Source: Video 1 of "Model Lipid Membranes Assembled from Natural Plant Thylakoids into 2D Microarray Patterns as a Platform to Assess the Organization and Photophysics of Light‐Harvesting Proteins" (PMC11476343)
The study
The authors mix thylakoid membranes extracted from spinach with synthetic DOPC lipid vesicles and add them to glass carrying a grid of polymerized Diyne-PC lipid. The grid leaves empty square corrals (nominally 20 × 20 µm) with exposed bilayer edges. It is a cell-free model system, studied by fluorescence lifetime imaging (FLIM) and atomic force microscopy.

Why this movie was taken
To follow the sample in real time during incubation with the mixture, before washing. Only chlorophyll fluorescence is detected (485 nm excitation, 655–725 nm emission, as stated for the related figure); the lipids are not labelled. Brightness is photon count; colour is fluorescence lifetime, from blue (short) through green to red (long). Chlorophyll lifetime is known to be shorter when light-harvesting proteins are tightly packed. Single panel; no clock or scale bar is visible in the frames seen. In the related figure each image sums 20 s of photons and the experiment lasted 30 min; the movie's own frame interval is not stated. The text cites Videos 1 and 2 together, so the exact match is not certain.

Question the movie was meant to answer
How do the amount, location and lifetime of chlorophyll fluorescence change over time, inside and outside the corrals?

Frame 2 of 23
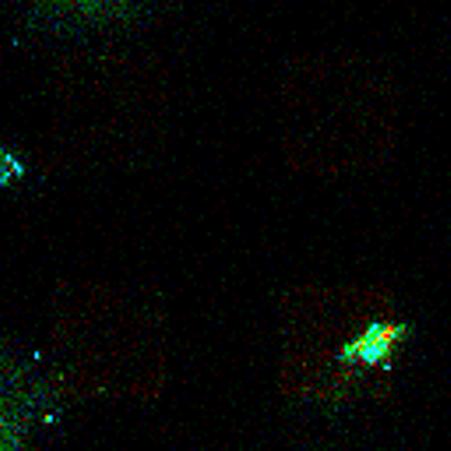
Spinach thylakoid membranes carry light-harvesting complexes and photosystems whose chlorophyll absorbs light and passes the energy between pigments. In the leaf, dense packing lets that energy reach reaction centres or quenching sites quickly, so chlorophyll fluorescence is short-lived. Here, extracted thylakoid membranes and DOPC vesicles meet a polymerized lipid grid, whose exposed bilayer edges are thought to help the arriving membranes rupture and fuse into a supported bilayer on the bare glass. DOPC should dilute the proteins, and greater spacing should lengthen the lifetime. The experiment asks whether chlorophyll proteins reach the corrals, and how tightly packed they are there.

Assembly has probably just begun: the corrals hold only a faint, sparse, mostly long-lifetime signal, while the grid between them stays nearly dark. Its confinement to the squares suggests the first chlorophyll proteins have settled there, thinly spread, though so few photons make each lifetime uncertain. One large membrane fragment lies over a corral and reaches its edge. Its strong, mainly short-to-intermediate lifetime fits proteins still packed much as in the native membrane, with small longer-lived patches showing that it is not uniform. Smaller short-lifetime particles lie elsewhere, and the diffuse patches are probably thylakoid material above the focal plane. The lipids are unlabelled, so bilayer coverage cannot be judged.

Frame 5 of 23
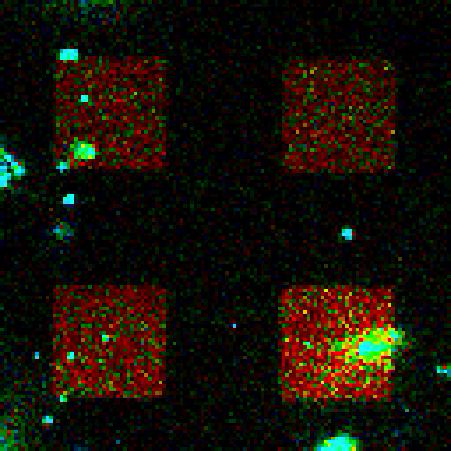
Chlorophyll proteins are rapidly populating the corrals, with most of the rise early in this interval and little further gain by its end. All four corrals now carry a mostly long-lifetime signal that stops sharply at the grid, as expected if thylakoid proteins enter a membrane on the glass and are spread out by DOPC. Longer lifetime also means less quenching, so brightness overstates protein number.

Corrals without a large fragment fill too, so small vesicles probably supply them. The fragment-bearing corral is about twice as bright as the upper corrals and half again as bright as its row neighbour. Its long-lifetime signal is first stronger near the fragment, then almost level across the square one frame later, while the grid alongside stays dark. That argues against simple blur and suggests the fragment sheds proteins that diffuse within this corral but cannot cross the grid. Meanwhile its short-lifetime core shrinks to about half its frame 2 area inside a growing intermediate fringe, as expected for loosening membrane, although overlap with the long-lifetime signal beneath could do the same.

More short-lifetime particles have arrived, including on the grid, where they show no surrounding long-lifetime spread; one between corrals keeps changing shape, so it is probably loosely attached.

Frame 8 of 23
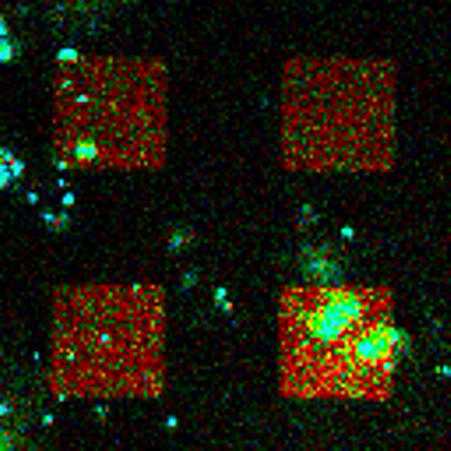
The corral membranes have nearly stopped gaining chlorophyll protein, while packed thylakoid material keeps arriving. Long-lifetime signal creeps up by only about 15% after its steep rise, as expected if most of the glass is already covered and little bare area remains for fusion, though vesicle depletion would look the same. The two upper corrals match each other; the lower-left one is about 40% brighter without any large fragment. Because every corral also brightens smoothly toward the lower row, part of that difference may be uneven illumination or focus. The fragment-bearing corral stands above this trend and has not evened out with its neighbours, which supports the grid as a barrier to diffusion.

A second large fragment appears in that corral between the last two frames. Its short-lifetime core shows that its proteins are still densely packed. It already has an intermediate-lifetime fringe, so a fringe need not mean slow loosening; overlap with the long-lifetime membrane beneath probably contributes. The smaller fragment in another corral persists without making that corral clearly brighter, so contact alone may not release much protein.

Short-lifetime particles also collect on the grid, still without long-lifetime spread. Fainter, shape-changing patches there, including one beside the new fragment, are probably loosely held. Another large fragment outside the corrals has left view, so not all material attaches stably.

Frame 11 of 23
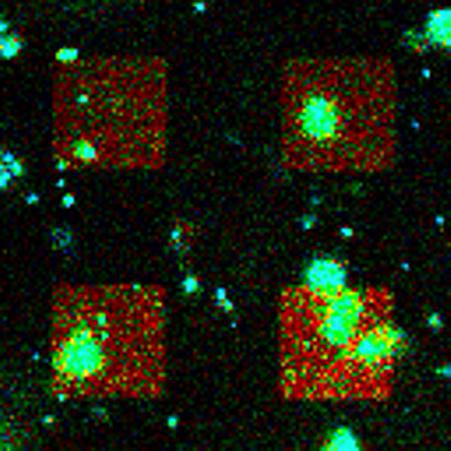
Large pieces of packed thylakoid membrane are now settling from solution, while the corral membranes gain no visible chlorophyll protein. Two more corrals receive a large fragment. Each begins as a faint, diffuse patch and becomes compact and bright within a frame or two, as expected for material sinking into focus. Another settles the same way on the grid beside the brightest corral, so the patch I called loosely held there was probably this fragment still above focus.

The grid fragment keeps a mainly short lifetime and spreads no long-lifetime signal across the polymer, so landing alone does not disperse its proteins. The corral arrivals look more intermediate, probably from overlap with the dilute membrane beneath. Neither corral has brightened away from its fragment, so any protein release is slow, small or yet to begin. All four corrals flicker together by roughly 10% from frame to frame, which points to the acquisition rather than the membrane; apart from this, the fragment-free areas show no clear loss, so there is no sign yet of photobleaching. The brightest corral keeps its excess, still supporting a diffusion barrier.

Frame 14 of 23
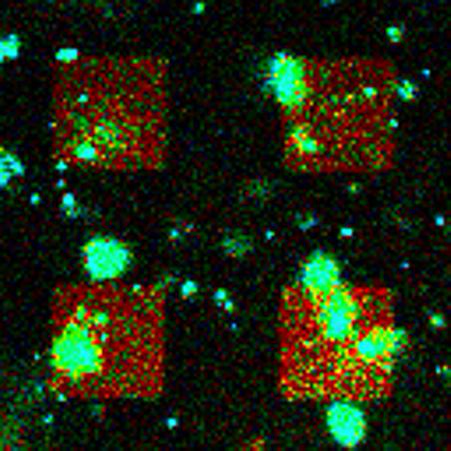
Large thylakoid fragments remain mobile after reaching the surface, so settling has not fused them into the corral membrane. My previous note treated the upper-right corral's fragment as settled, but it slides to the corner and now straddles the grid. The membrane it uncovers keeps its dim, long-lifetime signal, with no obvious trail of released protein. The part over the grid looks shorter-lived than the part over the corral, which supports overlap with the dilute membrane as a source of intermediate lifetimes.

Diffuse material over the upper part of the lower-left corral gives way to a compact fragment at its top edge, which then moves about 3 µm further onto the grid. The two are probably one fragment coming into focus while drifting. The fragment below the brightest corral moves up to its edge; both grid fragments are mainly short-lived and compact. Smaller material also enters the lower-left part of the upper-right corral, first diffuse and then tighter, and a faint new patch in the upper-left corral is probably material descending. In the brightest corral, intermediate-lifetime signal in the lower half fluctuates without a convincing lasting gain, so it gives no evidence of packed protein spreading. Elsewhere the corral membranes barely change.

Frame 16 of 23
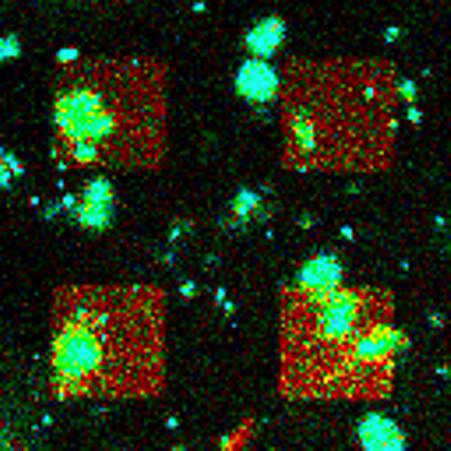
Packed thylakoid fragments keep wandering over the polymer, whose surface apparently holds them weakly. The fragment straddling the upper-right corral's corner slides wholly onto the grid and becomes more uniformly short-lived, further evidence that overlap with dilute membrane created its intermediate signal. It first looks elongated, then appears as two bodies. Their combined area is about 1.6 times that of the fragment before, so a second fragment probably joined it, although tumbling of one that split cannot be excluded. The uncovered corral is even and long-lived, without obvious added protein. The fragment on the grid above the lower-left corral drifts on toward the upper-left corral, covering about 10 µm in two frames, and the one below the brightest corral also moves away.

The upper-left corral's faint patch settles into a bright fragment, confirming descent, yet the membrane beyond it does not brighten. Fragments inside the lower corrals largely hold position, so edge or membrane contact may anchor some. An elongated, mostly long-lived body grows clearer on the lower grid, perhaps protein-poor mixed membrane or a patch over a grid defect.

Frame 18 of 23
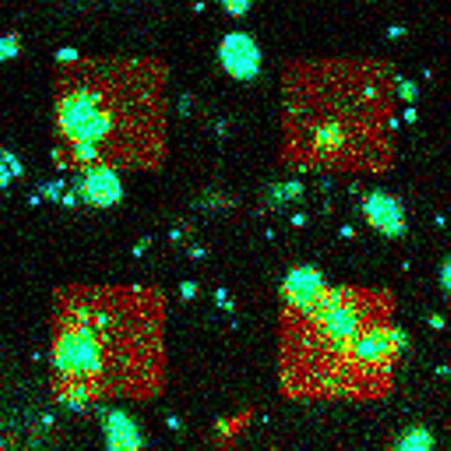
Thylakoid fragments are still arriving and wandering at the surface without visibly feeding the corral membranes, whose long-lifetime signal barely changes. The two bodies beside the upper-right corral move apart and drift away along the grid, each compact and short-lived, as expected for two fragments that had only met. The fragment that left the lower-left corral completes its crossing and comes up against the lower edge of the upper-left corral, still compact, so it has travelled between corrals without spreading. A faint patch below the upper-right corral becomes a compact fragment, as expected for descent into focus, and another enters beneath the lower-left corral.

Inside the upper-right corral, the small packed material fades into a diffuse patch, then a compact body appears closer to the centre. If this is the same material, the reversal points to tumbling or movement through focus rather than fusion, which should leave dispersed protein behind.

The fragment above the brightest corral slides over its corner, while the two already inside hold position, perhaps anchored by membrane contact. The long-lived body on the lower grid shifts slightly, making a fixed patch over a grid defect less likely.

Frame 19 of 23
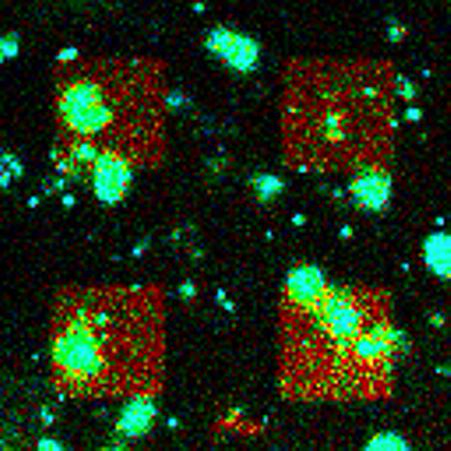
Large thylakoid fragments are still drifting and tumbling, with no sign of fusion. One reaches the lower edge of the upper-right corral, changing from oblong to rounder; others advance to the lower edges of both left corrals. The travellers share a component running from the lower toward the upper corrals, the fastest covering about 5 µm since the last frame, while the corrals stay put. Their sideways motion differs, some going left and others right, so weak flow may add to random motion but does not dominate it.

Small short-lifetime particles on the grid mostly hold position beside these travellers. I called the polymer weakly adhesive, but that now seems true mainly for large fragments, which may rest on few contacts and catch more flow. The three large bodies in the lower corrals also barely move.

The compact body inside the upper-right corral becomes two smaller spots without brightening the membrane around it, so tumbling or break-up fits better than protein release. The long-lived body on the lower grid swings to a different tilt, further evidence against a patch fixed to a grid defect; a loosely tethered, protein-poor membrane is more likely. Long-lifetime corral signal is otherwise steady.

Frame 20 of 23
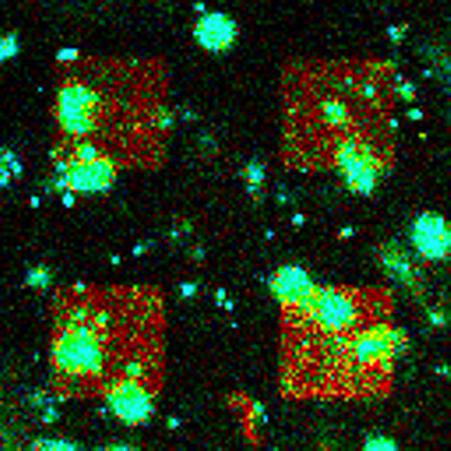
Thylakoid fragments are still carried across the surface without feeding the corral membranes. Most keep moving toward the upper row, several by 4–5 µm since the last frame, and now share a leftward component too. That strengthens the case for weak flow, while small particles on the grid mostly stay put. The fragment below the upper-right corral crosses the edge, so the grid boundary does not stop loose membrane. Its leading part, over the corral, turns intermediate while the part over polymer stays short-lived, again as overlap predicts; the fragment straddling the lower-left corral's bottom edge behaves the same way. The fragment on the grid between the two upper corrals changes from oblong to round, consistent with tumbling.

I treated the lower corrals' fragments as anchored, but the middle one in the brightest corral shifts with its neighbour, so its hold is loose; the other two barely move. In the upper-right corral, the two spots again look like one body, favouring tumbling over break-up. The long-lived body swings nearly upright and curves, suggesting a flexible, tethered membrane. A new diffuse patch outside the brightest corral is probably descending material.

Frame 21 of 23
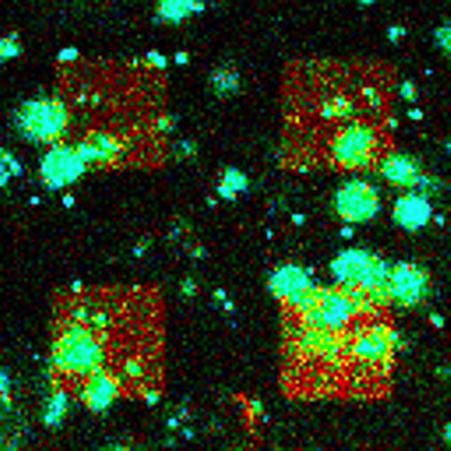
Thylakoid fragments are crowding the surface around the right-hand corrals while the other corral membranes stay steady. Several compact bodies now lie between and beside these two corrals where there were few, probably brought by settling and flow. The fragment that crossed into the upper-right corral moves deeper and turns round, while both large fragments at the upper-left corral shift left. One uncovers dim, long-lived membrane with no obvious protein trail, so even prolonged contact need not mean fusion.

The newcomers on the grid differ: one looks more intermediate than its short-lived neighbour with no corral beneath it. Overlap, which I had favoured, therefore cannot explain every intermediate lifetime; fragments probably also differ in packing.

The three bodies in the brightest corral hold position, and intermediate signal appears between and beside them. This could be protein beginning to spread, but unfocused material descending is as likely; whether it persists should help decide. The long-lived body on the lower grid shrinks, perhaps tilting or leaving focus.

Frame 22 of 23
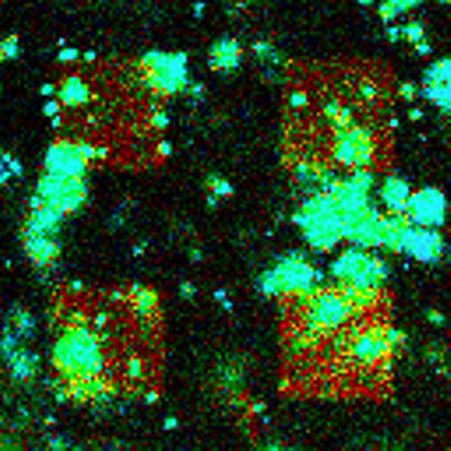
Packed thylakoid fragments are now gathering into clusters, while the corral membranes gain no clear long-lifetime signal. Between the right-hand corrals, separate bodies give way to one large, irregular mass with others beside it. A chain of fragments runs from the lower-left corner of the upper-left corral down over the grid, and a new fragment sits on that corral's upper right corner. Both clusters stay mainly short-lived, so gathering does not dilute their proteins. Thylakoid membranes adhere when cations such as magnesium screen their surface charge [PMC13070708], but crowding, overlap or movement during exposure could also make fragments look joined.

Long-lifetime signal in uncovered parts of both lower corrals falls by about 15–20% from the last frame. Short-lived light from the gathering material can pull the measured lifetime down without any loss of protein, so this need not mean that membrane is leaving.

In the brightest corral, much of the new intermediate signal between the bodies fades and long-lived membrane reappears. That favours loose or unfocused material over the protein spreading I had considered. The body at its upper right edge leaves, perhaps joining the mass, while the two older bodies inside stay. At the bottom of the lower-left corral, a compact body gives way to a diffuse intermediate patch; this could be spreading, but lifting from focus is as likely.

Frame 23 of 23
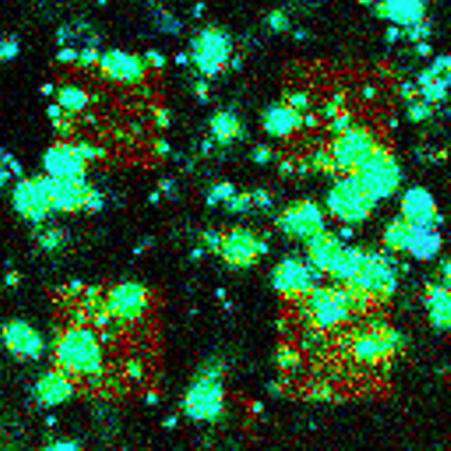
Packed thylakoid fragments keep accumulating and rearranging, but the clusters are not merging into the corral membranes. The irregular mass I described between the right-hand corrals gives way to an arc of rounded lobes over the upper corral's lower edge and a chain along the lower corral's top. It was therefore probably loosely touching or overlapping fragments rather than one fused membrane. The chain beside the upper-left corral also rearranges, and both groups stay mainly short-lived, so their proteins remain packed.

Several more compact bodies appear on the grid, probably through settling and flow; one lands beside the long-lived body on the lower grid, of which only short pieces remain visible. At the bottom of the lower-left corral, a compact body replaces the diffuse patch, favouring movement through focus over spreading. Intermediate signal returns across the brightest corral's lower half, but its coming and going argues for unfocused material.

Exposed parts of all four corrals now read shorter-lived than before. In three of them total brightness is not falling clearly, so mixing with light from material above is the likeliest cause; the brightest corral also dims overall, which overlap alone does not explain.

The movie thus ends with dilute, long-lived membrane confined to the corrals beneath a growing load of mobile, packed fragments. Washing would probably remove many of them, but that is not shown.

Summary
Chlorophyll proteins from spinach thylakoids reach the glass in two forms: diluted in a membrane confined to the corrals, and packed in fragments. Dense packing shortens chlorophyll lifetime; adding DOPC to surface aggregates of the antenna protein LHCII lengthens it from about 0.25 ns to 0.6–0.9 ns [PMC6135645]. At frame 2 the corrals are almost empty. By frame 4 all four carry long-lifetime signal ending at the grid, probably because small vesicles fused until little bare glass remained. In the corral touched by a large fragment, signal starts higher near the fragment, levels across the square by frame 4 and exceeds its neighbours, while the fragment's short-lifetime core halves; this suggests early protein release. Corral signal then nearly plateaus. From about frame 8 large short-lifetime fragments descend, and through frames 14–20 many slide and tumble, with a shared direction clearest at frame 20 that suggests weak flow. During frames 21–23 they crowd and cluster over corrals and grid, without visibly feeding the corral membranes. The frame interval is unstated; if 23 frames span 30 minutes, filling took only several minutes.

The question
The movie answers this partly. Inside the corrals, long-lifetime signal rises steeply between frames 2 and 4, gains about 15% more by frame 8, then stays broadly level to frame 20; the brightest corral alone slips by about 10%. Over frames 21–23 exposed corral areas read shorter-lived, mostly without losing total brightness, probably because short-lived material above mixes into the signal. Total fluorescence nearly triples between frames 5 and 23, mainly from packed fragments. The grid never gains an even long-lifetime layer: it shows a growing diffuse haze plus short-lifetime particles and fragments. Lifetime therefore separates two populations, rather than tracking late fragments as they fuse. Intermediate values often reflect overlap, though some fragments probably differ in packing. Unlabelled lipids, unknown timing and unfocused material leave bilayer coverage, protein number and the fusion route unresolved.

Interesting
1. An early fragment seems to feed its corral, while later arrivals brighten theirs little. In the study's companion video, a fragment-touched corral likewise fills from the fragment outward and ends about twice as bright as fragment-free neighbours. Early contact with bare glass or an exposed edge may permit release that completed membrane prevents. Release is fairly well supported; the dependence on timing is a guess. Adding fragments before or after filling, with labelled lipid, would test it.

2. The brightest corral slowly loses its excess and dims further at frames 22–23, while the others hold their total brightness. Bleaching should affect all corrals; self-quenching, protein loss or shading by overlying material remain possible. The loss is modest and its cause unknown. Raw photon counts and decay curves, compared with unilluminated corrals, would separate these.

3. A long-lifetime body on the lower grid, first seen around frame 14, bends and swings (frames 18–20), then is reduced to short pieces by frame 23. It may be a flexible, tethered membrane with dilute proteins, showing that mixing can occur away from the corrals. This is tentative. Lipid labelling with faster three-dimensional imaging would test it, and omitting DOPC would show whether mixing is required.

